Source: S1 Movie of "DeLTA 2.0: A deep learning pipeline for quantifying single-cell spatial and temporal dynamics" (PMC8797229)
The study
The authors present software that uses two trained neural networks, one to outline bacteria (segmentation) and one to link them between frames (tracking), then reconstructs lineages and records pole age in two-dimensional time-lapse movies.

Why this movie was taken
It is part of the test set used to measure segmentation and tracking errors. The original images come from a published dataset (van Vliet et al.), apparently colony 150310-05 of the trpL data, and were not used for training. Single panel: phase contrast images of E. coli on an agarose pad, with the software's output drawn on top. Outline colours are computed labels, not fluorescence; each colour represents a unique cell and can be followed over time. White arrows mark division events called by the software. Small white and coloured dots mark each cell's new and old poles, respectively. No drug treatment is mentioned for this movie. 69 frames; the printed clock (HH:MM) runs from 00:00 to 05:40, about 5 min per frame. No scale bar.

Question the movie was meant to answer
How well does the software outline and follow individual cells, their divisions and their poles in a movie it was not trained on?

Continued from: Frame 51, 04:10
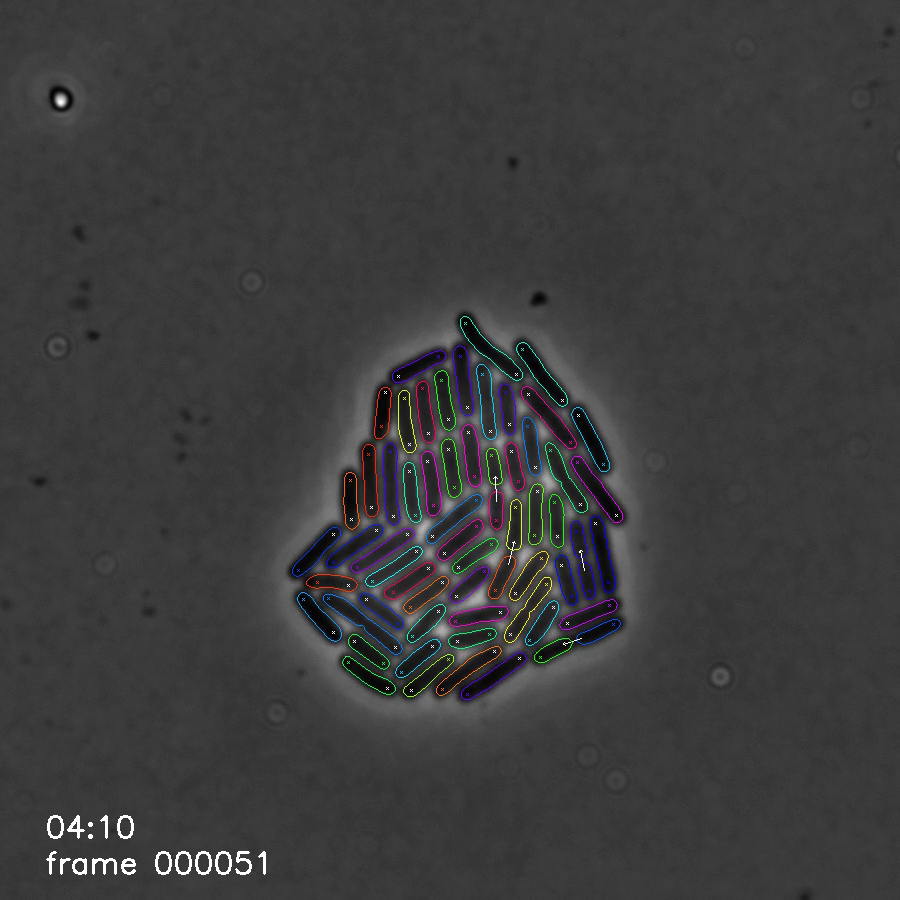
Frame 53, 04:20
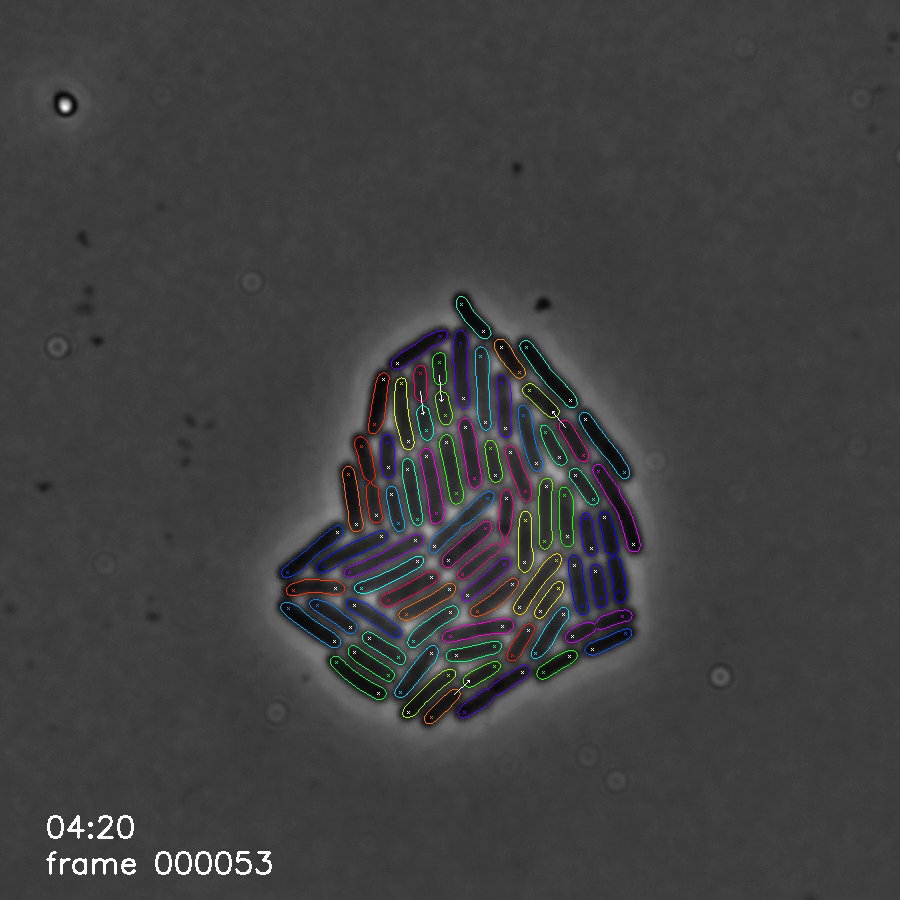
The colony resumes rapid division after the brief lull, going from 62 to 71 cells. All three pinched cells flagged earlier are called divided at 04:15, along with the curved apex cell and one on the left flank. Four more mothers split by 04:20, including two upper-left neighbours side by side, probably close relatives still in step. Cell number thus rises 1.15-fold, as does the footprint, which supports lingering synchrony, not slowed growth, as the cause of the lull.

Septation is advanced in further cells: the left-flank, right-flank and lower-right rims each hold a deeply pinched cell under one outline.

At 04:20 the software joins two central neighbours, a vertical cell and an oblique one, under a single outline that keeps the vertical cell's identity. *E. coli* does not normally fuse, and both bodies persist, so this is a segmentation error that leaves 70 outlines for 71 cells.

The apex daughters have moved apart, probably because elongating neighbours push them into the open rim.

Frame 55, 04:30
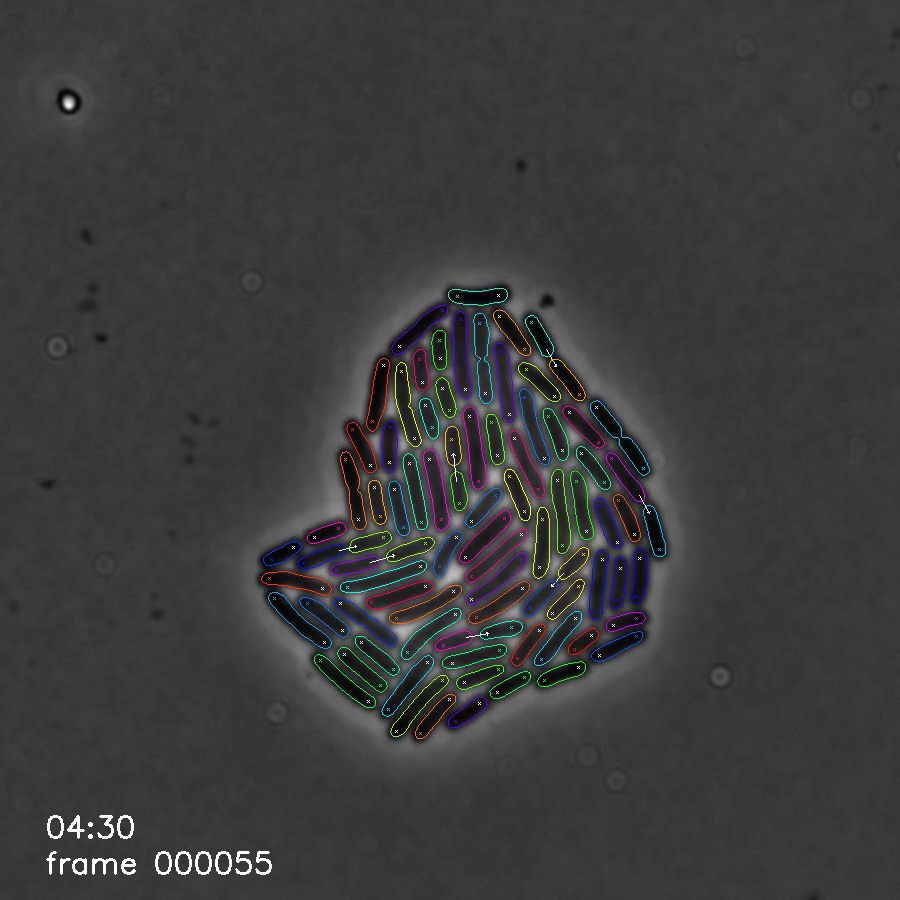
The colony keeps dividing at its rim and interior, going from 71 to 84 cells. Six mothers split by 04:25, including all three deeply pinched rim cells flagged earlier, and seven more by 04:30. The last seven include two long parallel neighbours on the left, probably relatives still in step. Cell number and footprint both grow nearly 1.2-fold, so growth remains fast; with divisions now spread almost evenly between frames, synchrony is probably fading. Four more cells are visibly pinched under single outlines.

A seventh division arrow at 04:25 is false. The two wrongly joined central neighbours regain separate outlines, and the software reads this as a birth. The oblique cell keeps the vertical cell's identity while its own record ends, and the vertical cell becomes a newborn, so both lineages and their pole ages are now wrong.

Growth also turns cells: the apex cell swings to lie across the files beneath it, probably pushed by their elongation. The central oblique mother's daughters fold apart beside a small cell-free gap.

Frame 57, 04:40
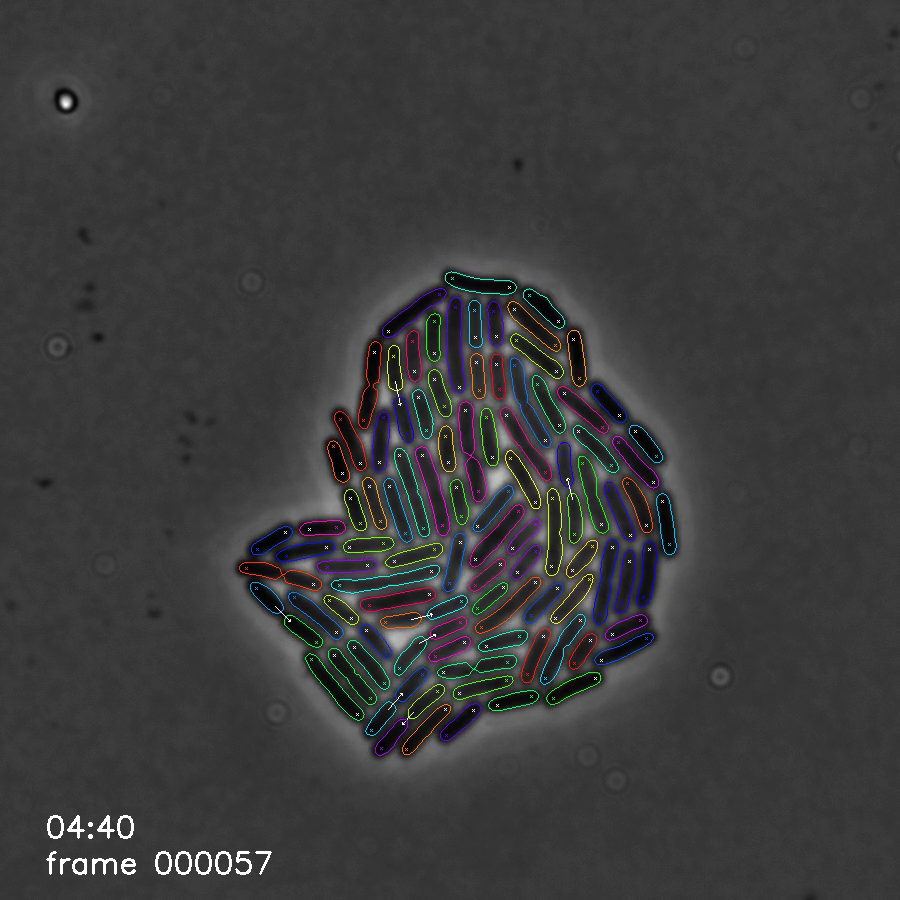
The colony keeps dividing at a steady pace, with seven mothers splitting by 04:35 and seven more by 04:40, taking it from 84 to 98 cells. That is a 1.17-fold rise in 10 minutes, with the footprint up 1.16-fold, so growth and division are in balance and crowding still has no visible effect on growth. Colony-wide synchrony has faded, but neighbours still divide together: two pairs at 04:35, below the apex and near the centre, and two pairs at 04:40, in the lower half. They are probably close relatives.

Of the four cells pinched at 04:30, three split within 5 minutes and the upper-left one within 10, so final septum closure varies between cells. Four others are now deeply pinched under single outlines: on the upper-left rim, at the centre, at the left tip and in the lower part.

Fresh junctions keep folding. Below the apex, one rim daughter swings nearly upright away from its sister, and in the lower interior new sisters bend apart beside a cell-free gap, probably because neighbours' elongation compresses weak junctions.

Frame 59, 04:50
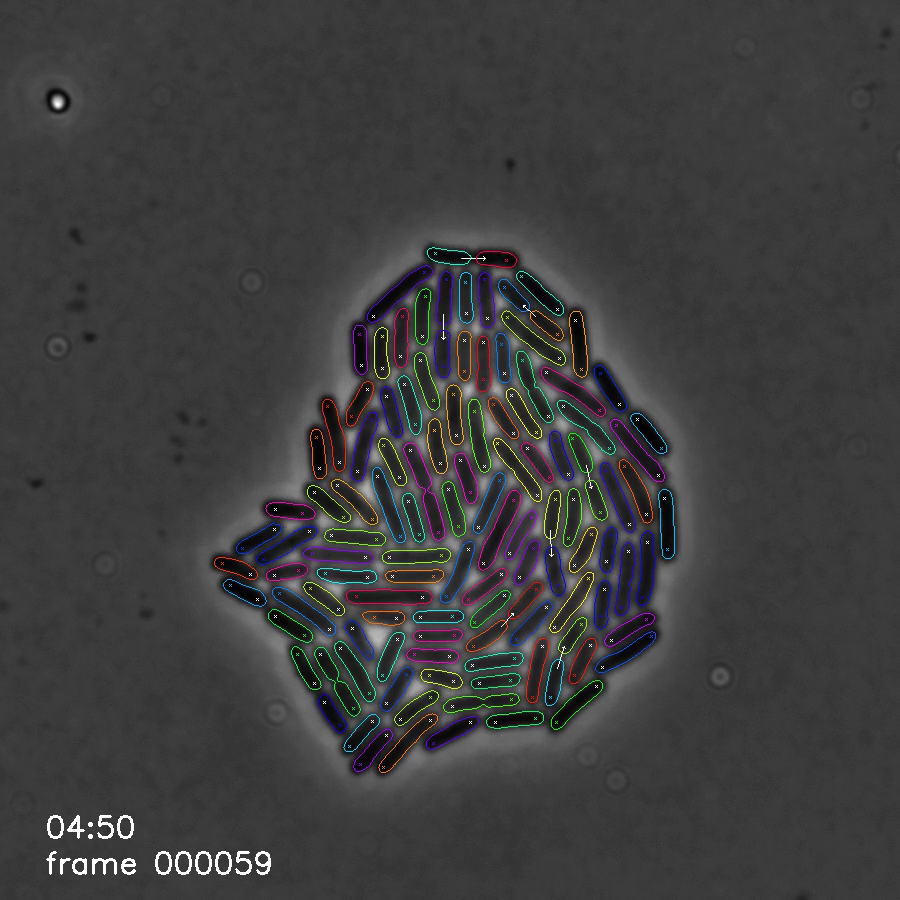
The colony speeds through another cluster of septations, with ten mothers splitting by 04:45 and seven more by 04:50, from 98 to 115 cells. This 1.17-fold rise slightly outpaces the footprint, which grows 1.15-fold, and neither shows cells running short of nutrients, even in the interior. All four cells pinched at 04:40 separate within 5 minutes. A lower-right cell already narrowed at 04:40 needs 10 minutes, while two right-interior neighbours pinch at 04:45 and split together by 04:50, probably as close relatives. At least three more cells (left of centre, lower left and near the base) are now deeply pinched under single outlines.

Elongation also reshapes the rim. The apex and left tip advance outward beyond the pad drift. In the left notch, two nearly upright cells tilt in step to an oblique angle, probably pushed by lengthening neighbours, and help fill it. The upper-left daughters fold apart at their fresh junction, whereas the small cell-free gap in the lower interior persists, probably because the surrounding cells brace one another.

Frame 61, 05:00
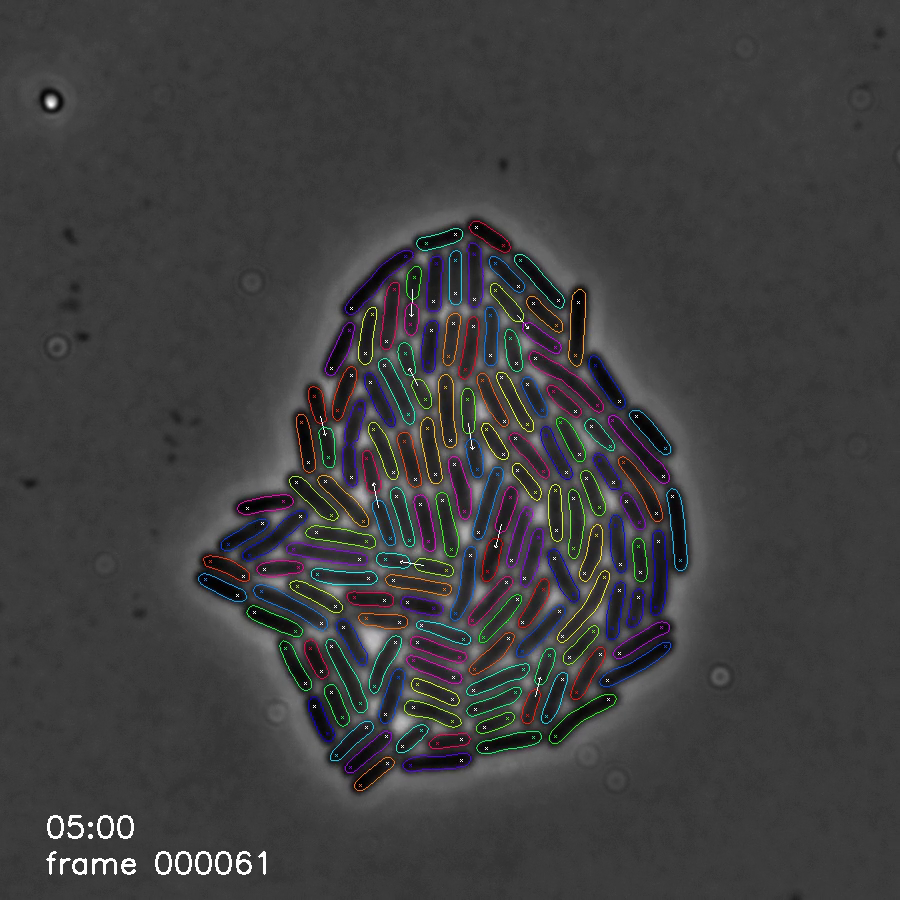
The colony keeps dividing at full pace, with ten mothers splitting by 04:55 and nine more by 05:00, taking it from 115 to 134 cells. Number rises 1.17-fold and footprint 1.15-fold. Many of the splits lie deep inside the patch, and interior cells lengthen at least as fast as those at the rim, so they still show no sign of being starved by crowding. The three pinched cells flagged earlier all separate by 04:55. Two interior cells become deeply pinched at 04:55 and split by 05:00, again showing rapid final closure. One near the upper-left flank is now pinched under one outline.

Elongation is also reorganising whole groups. Two adjoining stacks near the base, nearly horizontal at 04:50, tilt in opposite directions into a chevron, probably buckling where their ends meet. An oblique basal cell swings parallel to the stack above it, leaving a small cell-free gap beside one end. The apex daughters fold into a roof-like angle, probably as the upright files beneath push outward; the older interior gap persists.

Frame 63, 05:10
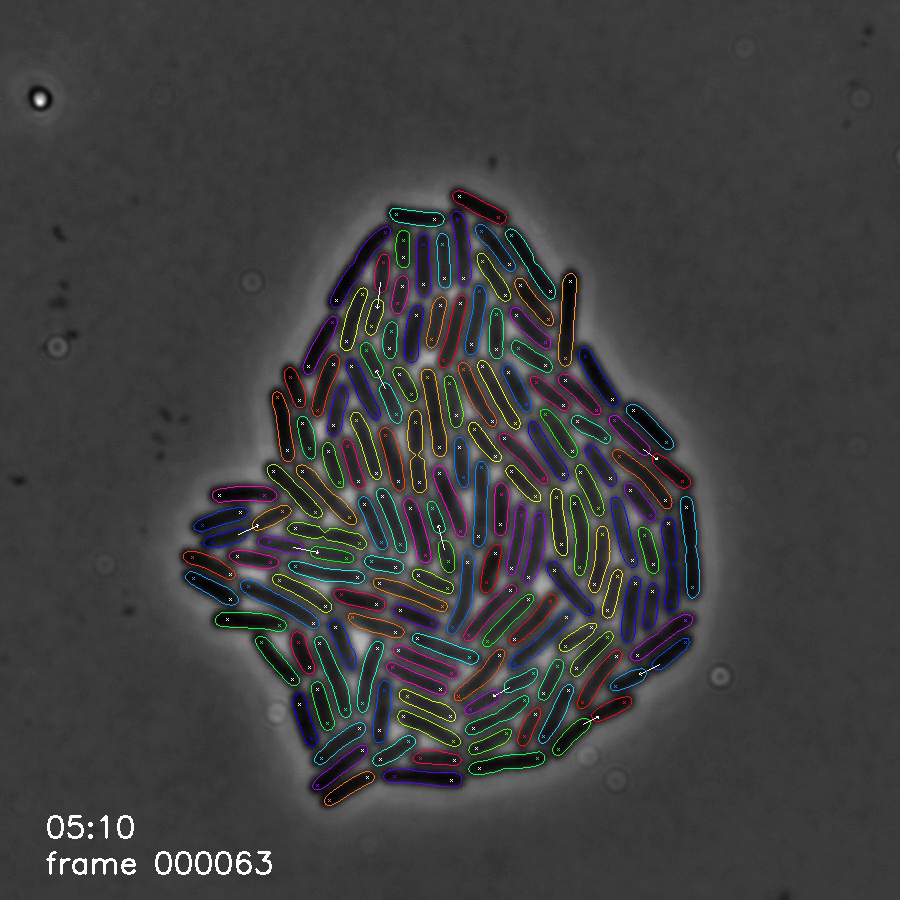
The colony keeps growing while division briefly slows: only three mothers split by 05:05, then nine by 05:10, taking it from 134 to 146 cells. That is a 1.09-fold rise, but the footprint still grows about 1.15-fold, as it did over the previous 10 minutes. Cells are therefore lengthening at nearly the usual rate, and the lull probably reflects leftover clustering of division times among relatives, as at 04:10, rather than nutrient shortage.

The upper-left pinched cell flagged earlier splits by 05:05. Three cells pinched at 05:05, at the centre, left and lower-right rim, separate by 05:10. Two more, at the centre and left, are now deeply constricted under single outlines; the left one's halves are already offset, so it may be two cells.

At the apex, the roof-like angle opens as one daughter swings past horizontal and an upright cell advances into the space between them, probably wedging them apart. Below the left tip, a rim cell rotates outward to nearly horizontal.

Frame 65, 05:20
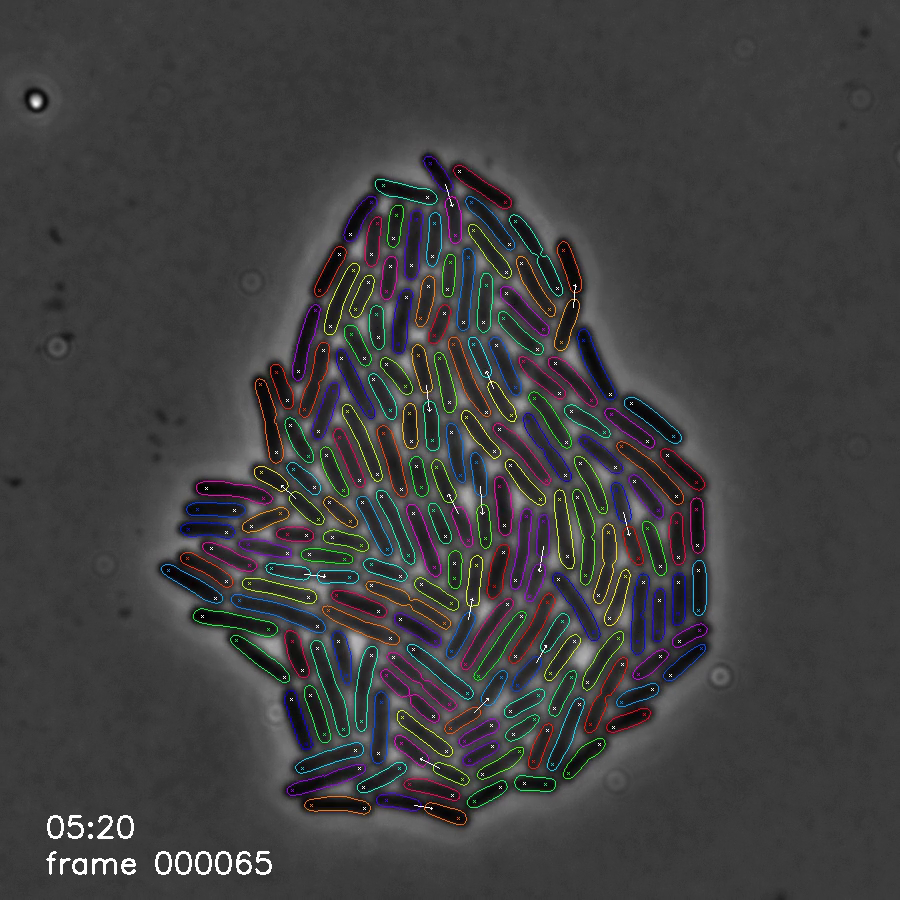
The colony rebounds from the brief division lull: ten mothers split by 05:15 and fifteen more by 05:20, taking it from 146 to 171 cells. Number rises 1.17-fold while the footprint again grows about 1.15-fold, so the lull was mainly a matter of division timing. Averaged over lull and rebound, the footprint doubles in about 50 minutes, slightly slower than the 46 or so earlier, so growth may be beginning to ease. Most of the latest splits are interior, so crowded cells still complete septation normally.

Both deeply constricted cells flagged at 05:10 separate within 5 minutes. Several pinched at 05:15 also split by 05:20, but a right-flank cell below the apex stays joined, so final closure again varies. Two adjacent parallel cells in the lower interior are now pinched together, probably as close relatives in step.

At the apex, the upright cell pushes between its neighbours and divides, its outer daughter tilting beyond the rim; this supports the wedging idea. An oblique basal cell swings nearly horizontal along the rim, probably pushed by cells elongating behind it.

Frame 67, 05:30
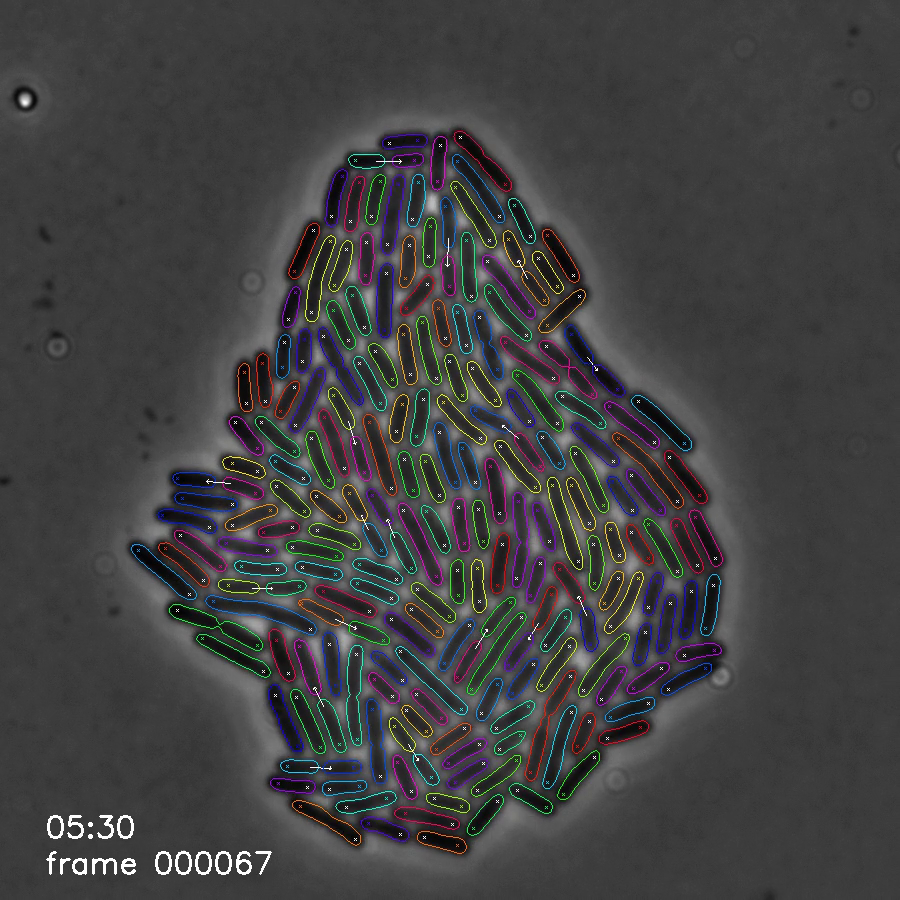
The colony is still growing and dividing steadily: about 14 mothers split by 05:25 and 17 more by 05:30, bringing it to roughly 200 cells. Number rises nearly 1.2-fold but the footprint only about 1.14-fold, equivalent to a doubling in just over 50 minutes, so division is catching up while elongation has eased slightly. Interior cells still lengthen at least as fast as rim cells, so local crowding is not the obvious cause.

The right-flank cell that stayed joined at 05:20 separates by 05:25. The two parallel lower-interior cells split in the same interval, supporting synchrony between close relatives. Two cells pinched at 05:25, at the apex and above the left tip, split by 05:30. A lower-left rim cell is now sharply pinched, while a longer neighbour shows no clear constriction, so septation timing still varies.

Fresh junctions keep folding. On the upper-right rim, sisters split at 05:20 swing from end to end to nearly perpendicular, and the left-flank sisters bend apart within 5 minutes of dividing. At the apex, the outer daughter rotates to lie flat across its neighbour, probably because it is free to pivot at the open rim.

In the lower right, the software makes another joining error at 05:30: two sisters that separated at 05:00 are put back under one outline, ending one sister's record.

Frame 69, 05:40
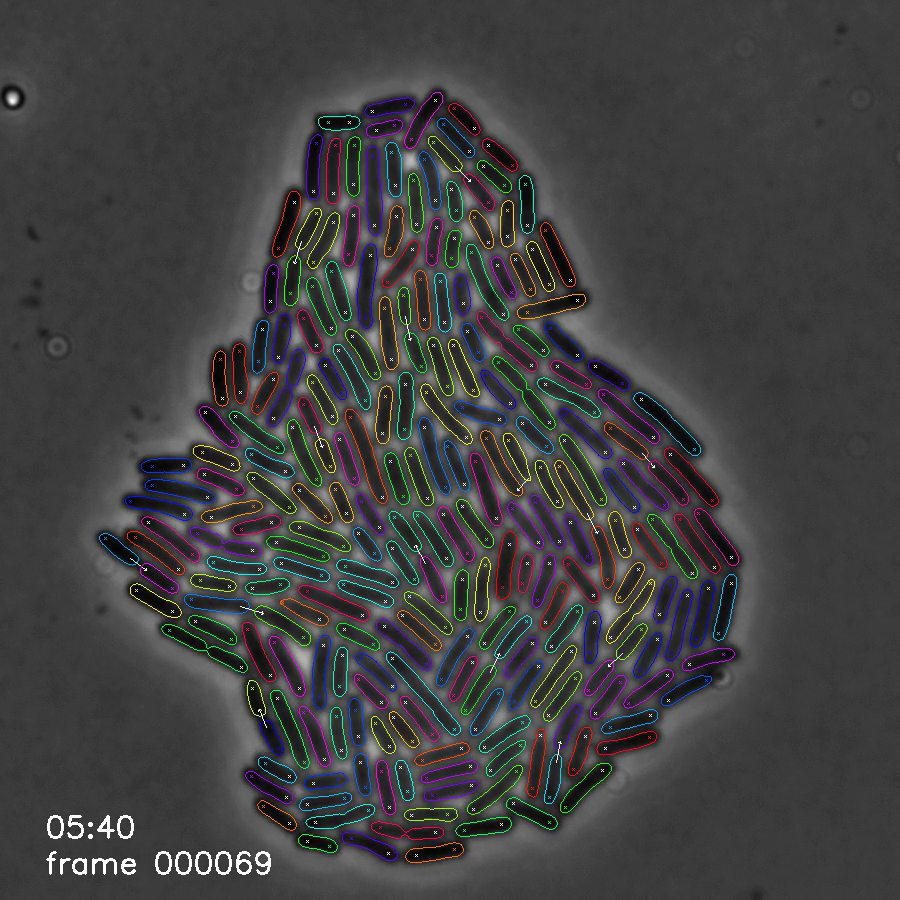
The colony ends the movie still growing, a little more slowly: about 12 real divisions by 05:35 and 12 more by 05:40 take it from roughly 200 to about 226 cells. Number and footprint rise only 1.12- to 1.14-fold, a doubling of 50–60 minutes, so growth has eased without reaching a plateau; the frames do not show why.

The pinched lower-left rim cell divides by 05:35; its longer neighbour pinches only at 05:40, still under one outline. The left-tip cell is constricted at 05:35 and split by 05:40. On the upper-right rim, two parallel neighbours divide together and a third follows within 5 minutes, probably as relatives partly in step. Open-edge cells keep pivoting: the upright apex cell tilts outward, and an oblique right-flank cell swings nearly horizontal, probably levered by elongating neighbours.

Four division arrows are false. At 05:35 the rejoined lower-right sisters are called divided a second time, and in the lower left an arrow links one half of a newly split mother to a neighbouring daughter, whose pole marks flip. Also at 05:35, two right-of-centre sisters apart since 05:25 are put under one outline, then called divided again at 05:40. Near the centre at 05:40, a long cell's identity jumps to its shorter neighbour, so the unchanged long cell is recorded as newborn. Each error corrupts lineage and pole age.

